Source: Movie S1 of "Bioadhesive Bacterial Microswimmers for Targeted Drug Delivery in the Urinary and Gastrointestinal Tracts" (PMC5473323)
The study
The authors couple Escherichia coli to synthetic microparticles ("bacteriabots"), intended as drug carriers, and test their motility, their attachment to mannose-bearing surfaces and cells, and their toxicity.

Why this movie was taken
It is part of the first characterisation of the fabricated bacteriabots. Streptavidin-coated PMMA particles, 2.2 µm across, were joined to E. coli carrying a biotinylated antibody against lipopolysaccharide. The caption does not give the strain; it is probably MG1655, which has type I pili. The movie holds phase contrast and fluorescence recordings, after a title card. Red is the Red4 dye inside the particles; no label on the bacteria is mentioned, so the red channel reports particles only. The scale bar in the fluorescence view is 20 µm. No clock is visible in the frames supplied, and the frame interval and playback speed are not stated.

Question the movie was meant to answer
How do microparticles coupled to bacteria behave in liquid, and do they change position over time?

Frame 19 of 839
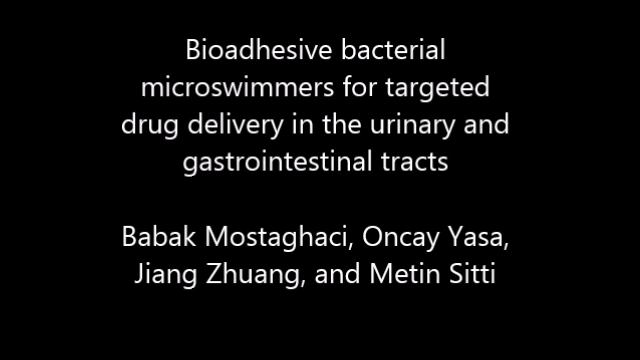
The system is a hybrid swimmer: a living E. coli cell serves as the motor, and a 2.2 µm PMMA particle is its cargo. Biotinylated antibodies grip lipopolysaccharide on the cell's outer membrane and bind streptavidin on the particle, so the joint is strong but falls at no fixed place on the cell. In free E. coli, proton flow turns the flagellar motors; counterclockwise rotation bundles the helical filaments and drives a run, while clockwise rotation loosens the bundle and the cell tumbles into a new heading. A particle wider than the cell body adds drag, and an off-centre attachment should add torque, so a bacteriabot would be expected to move more slowly and along curved or erratic paths. Type I pili, probably present if the strain is MG1655, carry the FimH adhesin that binds mannose, which would let the swimmer hold on to urinary or gut epithelium.

The experiment asks whether coupled particles travel. Because Brownian motion also displaces particles this small, persistent directed paths will be better evidence of propulsion than a change of position alone. The frame is still the title card, naming those two tracts as the intended targets, so it shows no cells or particles and says nothing yet about attachment or motility.

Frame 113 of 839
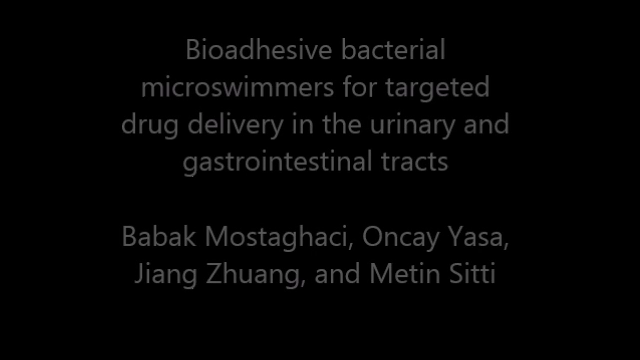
The bacteriabots have not yet come into view: the title card is only fading out, so this interval adds no evidence about attachment or propulsion, and the dimming reports nothing about the cells or the Red4 dye.

When the recordings begin, the two views should answer different parts of the question. Phase contrast draws its contrast from refractive index, so it can show both E. coli and particles and may reveal whether a cell sits on a given particle. The Red4 signal follows the cargo alone, so a particle moving there will not by itself identify its motor. Neighbouring particles can help separate the causes: bulk flow would carry them all in a similar direction, whereas bacteria pulling or pushing independently should send them along different headings, with particles that lack a working motor only jittering.

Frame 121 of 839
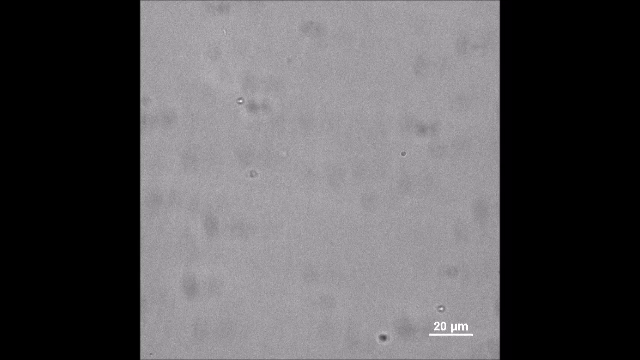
The bacteriabot suspension is now in view by phase contrast, and it is dilute: only about half a dozen compact bodies lie in a field roughly 165 µm wide, mostly tens of micrometres apart. At that spacing each swimmer should move largely independently, with little push from its neighbours' flow. Most of these bodies are about 2 to 3 µm across, as expected for the PMMA particles. Some have bright centres and others are dark or ring-like, probably because they float at different depths, so these differences need not mean different cargo. One faint, thin streak a few micrometres long could be a free E. coli cell, but no attached rod can be made out on any particle, and flagella are too thin to see here.

The broad grey smudges may be particles far from focus or dirt on the optics; staying fixed would favour dirt. This first view provides starting positions and cannot yet show propulsion.

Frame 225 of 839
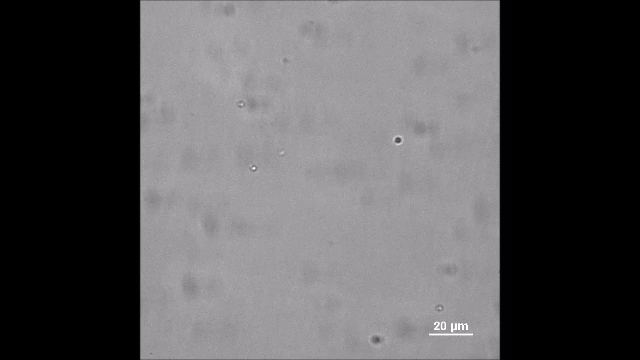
The bacteriabots are moving very unequally, which points to something local acting on individual particles rather than to flow carrying them all. The right-hand particle climbs nearly 9 µm toward the top of the field in one sustained excursion over about 40 frames, then turns back by about half. It also changes from a small dark ring to a broad dark disc with a halo, so it shifts in depth too. Over the same interval, two bright-centred particles end less than 2 µm from where they began. Similar particles should show similar Brownian motion, so the large, persistent excursion probably comes from an attached E. coli, and its turns fit tumbling or off-centre thrust. No rod is clearly resolved on it, however, and without a known time scale diffusion cannot be excluded.

The left-of-centre particle wanders as far as 5 µm and ends about 3 µm away. As it comes into focus, a small lobe shows on its edge and swings through more than a third of a turn within about ten frames: the first sign of a possible attached cell.

Two faint, thin bodies change tilt but hardly travel, as expected of free, non-swimming cells. Most grey smudges stay fixed, favouring dirt on the optics, but a few near-focus bodies shift and are probably deeper particles.

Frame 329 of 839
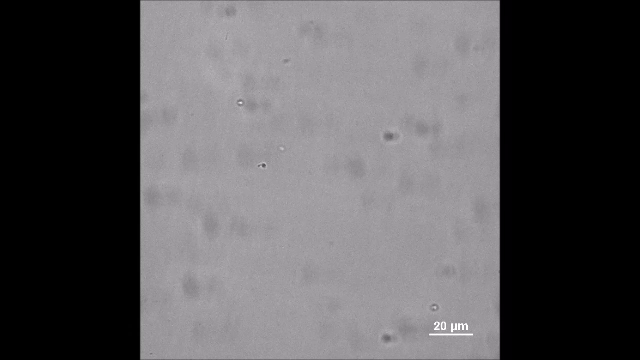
The clearest bacteriabot is the left-of-centre particle, which now shows what it carries: a narrow rod projecting about 2 µm from its edge, with the size and shape expected of an attached E. coli. The lobe is seen intermittently through the interval, bright at first and dark by the end, as the particle passes from bright-centred to ring-like to dark while changing depth. It swings to many different sides, at one point through more than half a turn in about ten frames. An optical doubling would keep one fixed direction, as the blurred right-hand particle's does, so this is a real attached body, although a rod-shaped fragment cannot be ruled out. Such rapid turning suggests torque from working flagella. The particle itself wanders, backtracks and shifts only about 4.5 µm, so little of that torque yet becomes travel.

The strongly displaced particle of the last interval drifts about 4.5 µm the other way and blurs further out of focus, while one near the bottom edge moves nearly 7 µm and then edges back. Opposed headings argue against shared flow. These paths wind, however, so distance alone does not separate thrust from Brownian motion here.

One thin body keeps tilting while moving only about 2 µm, still like a non-swimming cell.

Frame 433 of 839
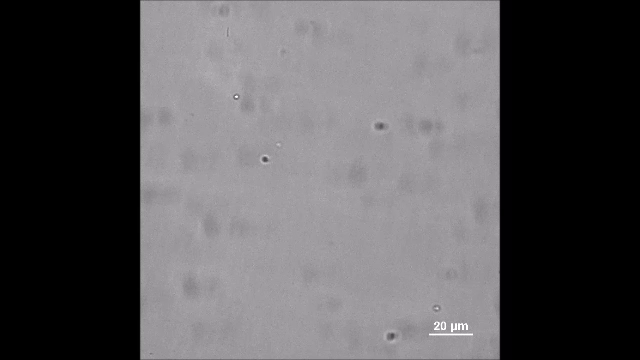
The left-of-centre bacteriabot is turning repeatedly as a coupled unit. Its attached rod sweeps from one side over the top to the far side, roughly two-thirds of a turn in about 20 frames, then reappears on the lower edge and swings round again, always in contact with the particle. That fits an E. coli held by antibody and streptavidin. A free thin body nearby, probably a cell a few micrometres long, tilts only slightly over the same span, so Brownian rotation alone is an unlikely cause and flagellar torque is the better explanation, although projection can exaggerate a turn seen end-on. The rod becomes hard to see only as the particle moves out of focus and grows into a larger dark disc. Turning is not thrust: the particle ends only about 3 µm away after winding back on itself, as expected if the cell pushes off-centre and spins its cargo more than it advances it.

The right-hand particle travels furthest, about 6 µm net: it runs sideways for about 6 µm on a nearly straight course, then turns toward the top edge and partly back. No attached cell is resolved. Most nearby particles and thin bodies also shift toward the top by 2 to 4 µm, so weak flow may add to their individual motion.

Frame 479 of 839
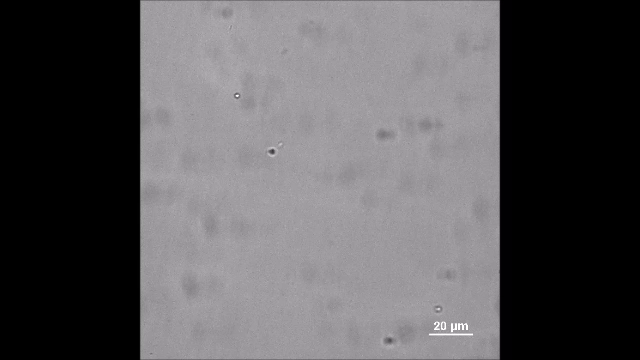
The left-of-centre bacteriabot now makes its most directed move so far. It advances nearly 5 µm on a roughly constant heading, with one larger step of about 2 µm midway, and approaches a small free body, narrowing the gap from about 9 to 5 µm. That body, perhaps an E. coli cell changing tilt, itself moves only about 1 µm, so the flow around it hardly accounts for the approach.

A blurred particle right of centre moves almost 4 µm largely the opposite way and further out of focus, while the bottom-edge one drifts about 2.5 µm that way. Shared flow therefore explains this interval poorly. Two bright-centred particles shift well under 1 µm, although they may be hindered near a surface.

Thrust from the attached cell is a plausible cause, since the same particle was just turning with a rod on its edge, but the rod is seen only in glimpses now that the particle is a large dark disc. In water, a 2.2 µm sphere would typically need tens of seconds to diffuse 5 µm, so the missing frame interval decides how strong this evidence is.

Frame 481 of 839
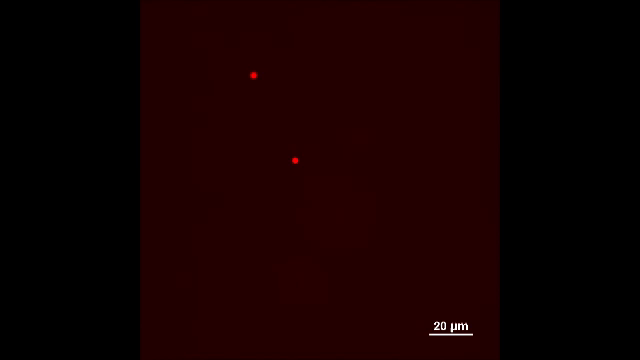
The recording now follows the bacteriabots' cargo alone. Two compact Red4 signals, about 43 µm apart, mark dye-loaded PMMA particles, each about the size expected for a single 2.2 µm sphere broadened by blur. They are well separated, with no sign of a particle cluster. E. coli carries no reported label, so a bacterium could be attached to either particle without showing here; its absence does not mean a bare particle.

The abrupt change of view cannot be read as movement. The two phase-contrast particles nearest these positions were only about 30 µm apart, and neither the bright-centred particle near the scale bar nor the dark one at the bottom edge has a matching signal. This is therefore probably a different field or time, and the tumbling candidate should not be identified with either particle. The particles show no visible displacement in the first fluorescence frames, so this view supplies new starting positions, not evidence of propulsion.

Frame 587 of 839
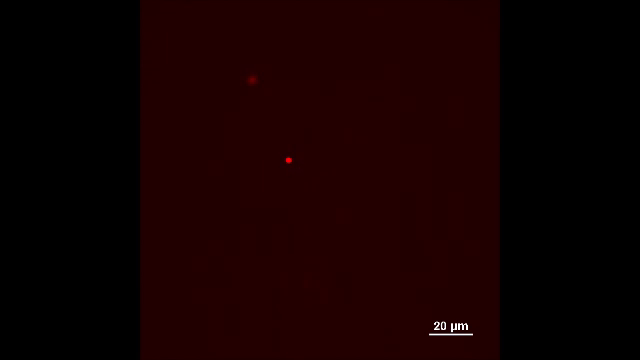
The particle nearer the centre now behaves like a bacteriabot with a working motor. It runs about 9.5 µm away from its neighbour on nearly one heading in under 30 frames, then turns back past its start, veers sideways and slows. Its path is roughly 21 µm, yet it ends only about 3 µm from where it began. Runs by an attached E. coli, broken by tumbles or bent by off-centre thrust, would explain such a path, though no cell can be seen here. In other work, E. coli carrying 2.2 µm PMMA particles swam at about 10 µm/s on average (PMC6023875), so a run of this length would take about a second, whereas a bare sphere would typically need well over a minute to diffuse as far.

The other particle is a useful control. It shifts only about 2 µm in all and about half a micrometre during its neighbour's run. Equal-sized spheres should diffuse similarly, so this contrast favours propulsion over shared flow or Brownian motion even without a clock, although two particles are a small sample. The slower one's Red4 signal dims and spreads while the other's stays bright, so it is leaving the focal plane rather than bleaching. It is perhaps sinking, since PMMA is denser than water.

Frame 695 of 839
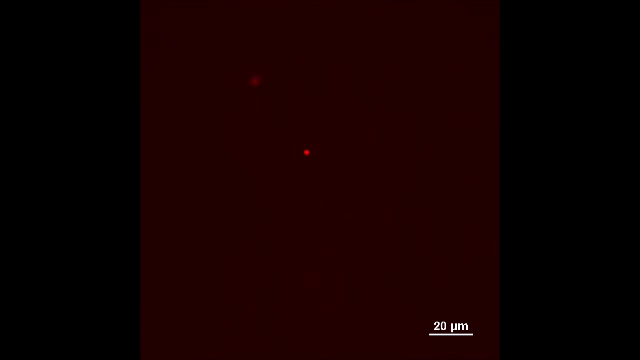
The particle nearer the centre still behaves like a bacteriabot under thrust, now probably moving in depth as well as across the field. It moves about 9 µm net along a zigzag path of roughly 14 µm. Most of its progress is a sideways run of nearly 5 µm midway, after which it nearly stalls.

Its Red4 signal falls to about a tenth and then returns unevenly to full brightness, so it left the focal plane and came back rather than bleaching. Unlike its neighbour's, the spot stays narrow as it fades, perhaps because it lies on the opposite side of focus. The neighbour's blur stays about the same, so a shift of the microscope's focus is less likely to be the cause. PMMA sinks in water, so settling alone cannot explain both legs; an attached E. coli pushing off-centre, on a helical or wobbling path, probably could. Helical paths are common for bacteria-driven beads in other work (PMC5604384).

The neighbour drifts only about 1.5 µm in a broadly similar direction, so weak flow may add a little, unless flow differs with depth. Its steady blur weakens my suggestion that it was sinking. Without a clock, diffusion remains possible.

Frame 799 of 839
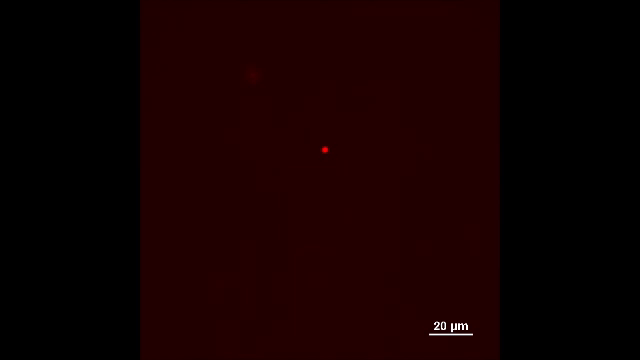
The particle nearer the centre gives the strongest sign yet of sustained propulsion. After a slow start it advances about 9.5 µm on almost one heading over about 55 frames without turning back, then curls round and partly back. Its path is about 17 µm, ending 8 to 9 µm from its start. Diffusion would rarely hold one direction for so long, and the path bends mainly in one sense. Steady off-centre thrust from an attached E. coli, or circling near a surface as free E. coli do in other work (PMC4438609), probably explains this arc better than a tumble, which would reorient it randomly.

Its Red4 signal dims to less than a third early on, then recovers and stays bright through most of the run and the curl, so it again changes depth as it moves.

The neighbour drifts only about 2.7 µm, largely across that heading, which argues against the weak shared flow I suggested. Its signal fades and spreads further, so continued defocus, perhaps by sinking, looks likelier again. The motor remains inferred, as no cell is visible.

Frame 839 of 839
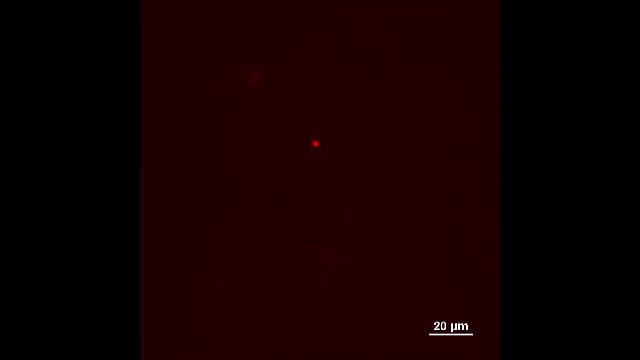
The particle nearer the centre makes one more outing that fits a bacteriabot under uneven thrust. It travels about 5 µm net along a path of about 6 µm, then slows to roughly half its first pace while its heading swings from sideways toward the top of the field. This turn runs opposite to the arc it had just made, so steady circling in one sense no longer describes the path; a tumble, a change in off-centre push or a helical track seen from the side would all reverse the bend. Its Red4 signal stays bright through the faster phase and dims only at the end, so it is probably leaving the focal plane again, and part of the apparent slowing may be motion in depth.

The neighbour shifts about 1.2 µm in nearly the opposite direction, which again weakens shared flow, though its blurred centre is hard to place. Such small shifts would suit a particle diffusing over a few seconds, if playback is near real time.

The movie therefore shows that particles change position very unequally. It makes bacterial propulsion likely for this one, though its motor cell is never seen; the attached rod was visible only on a particle in phase contrast.

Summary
A bacteriabot joins living E. coli to a 2.2 µm PMMA particle through biotinylated antibody on lipopolysaccharide and streptavidin on the particle. Proton-driven flagella should supply thrust, while the cargo adds drag. With no clock, times are frame numbers.

After the title card, phase contrast (121–479) shows a dilute suspension moving unevenly. One particle climbs nearly 9 µm (165–203), then turns back by about half by 225. Another carries a lobe from about 213, resolved by 329 as a rod projecting about 2 µm, probably a bacterium. The rod swings round the particle repeatedly, once through about two-thirds of a turn in 20 frames, and the particle moves about 11 µm net between 225 and 479. Some of this may be drift, since nearby bodies shift about 4 µm in a partly similar direction, while a particle near the scale bar ends under 1 µm away.

Red4 fluorescence (481–839) follows cargo only. One particle runs about 9.5 µm by 509, returns, zigzags, curves and repeatedly changes depth, ending about 14 µm from its position at 587. Its neighbour ends only about 1 µm away and fades out of focus.

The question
The movie answers the question partly. Particles clearly change position, very unequally, along winding or curved paths and in depth. Two observations best support bacterial motors. In phase contrast, a rod is seen on a particle that turns faster than Brownian rotation would readily allow, while a free thin body only tilts. In fluorescence, the mobile particle makes long runs on one heading (to 509, and 721–775), and its mean squared displacement over about 100 frames is roughly fifteen times its neighbour's, a comparison that needs no clock. A free sphere would typically need about four minutes to diffuse its net distance after 587. E. coli carrying such particles swim at about 10 µm/s in other work (PMC6023875), so its longest runs would take about a second.

The motor of the fluorescent swimmer remains inferred, because E. coli is unlabelled there, and the particle with the visible rod turns more than it travels. The missing frame interval prevents a speed, and surface hindrance could have slowed the neighbour.

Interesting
First, the mobile Red4 particle bends mainly in one sense by 799, then the other way by 839. This could mean off-centre thrust on a helical path, as seen for bacteria-driven beads (PMC5604384), a tumble, or circling near a wall that was then left. Confidence is low to moderate, from one particle. Three-dimensional tracking of labelled cells at known wall distances, with smooth-swimming mutants that cannot tumble, would separate these.

Second, that particle leaves and regains focus (587–695), so settling alone fails to explain it. This could be helical swimming or lift by a cell. Its neighbour's blur hardly changes, which makes focus drift less likely; confidence is moderate for motion in depth and low for its cause. Depth tracking with bare particles and motor-disabled cells would test it.

Third, thin bodies tilt but hardly travel (121–479). They may be free cells whose motility was lost: in other work the washing steps of antibody coupling reduce motility and viability (PMC6023875). Confidence is low, because they could be debris. Live/dead and flagellar staining, plus swimming assays before and after antibody coating, would tell.

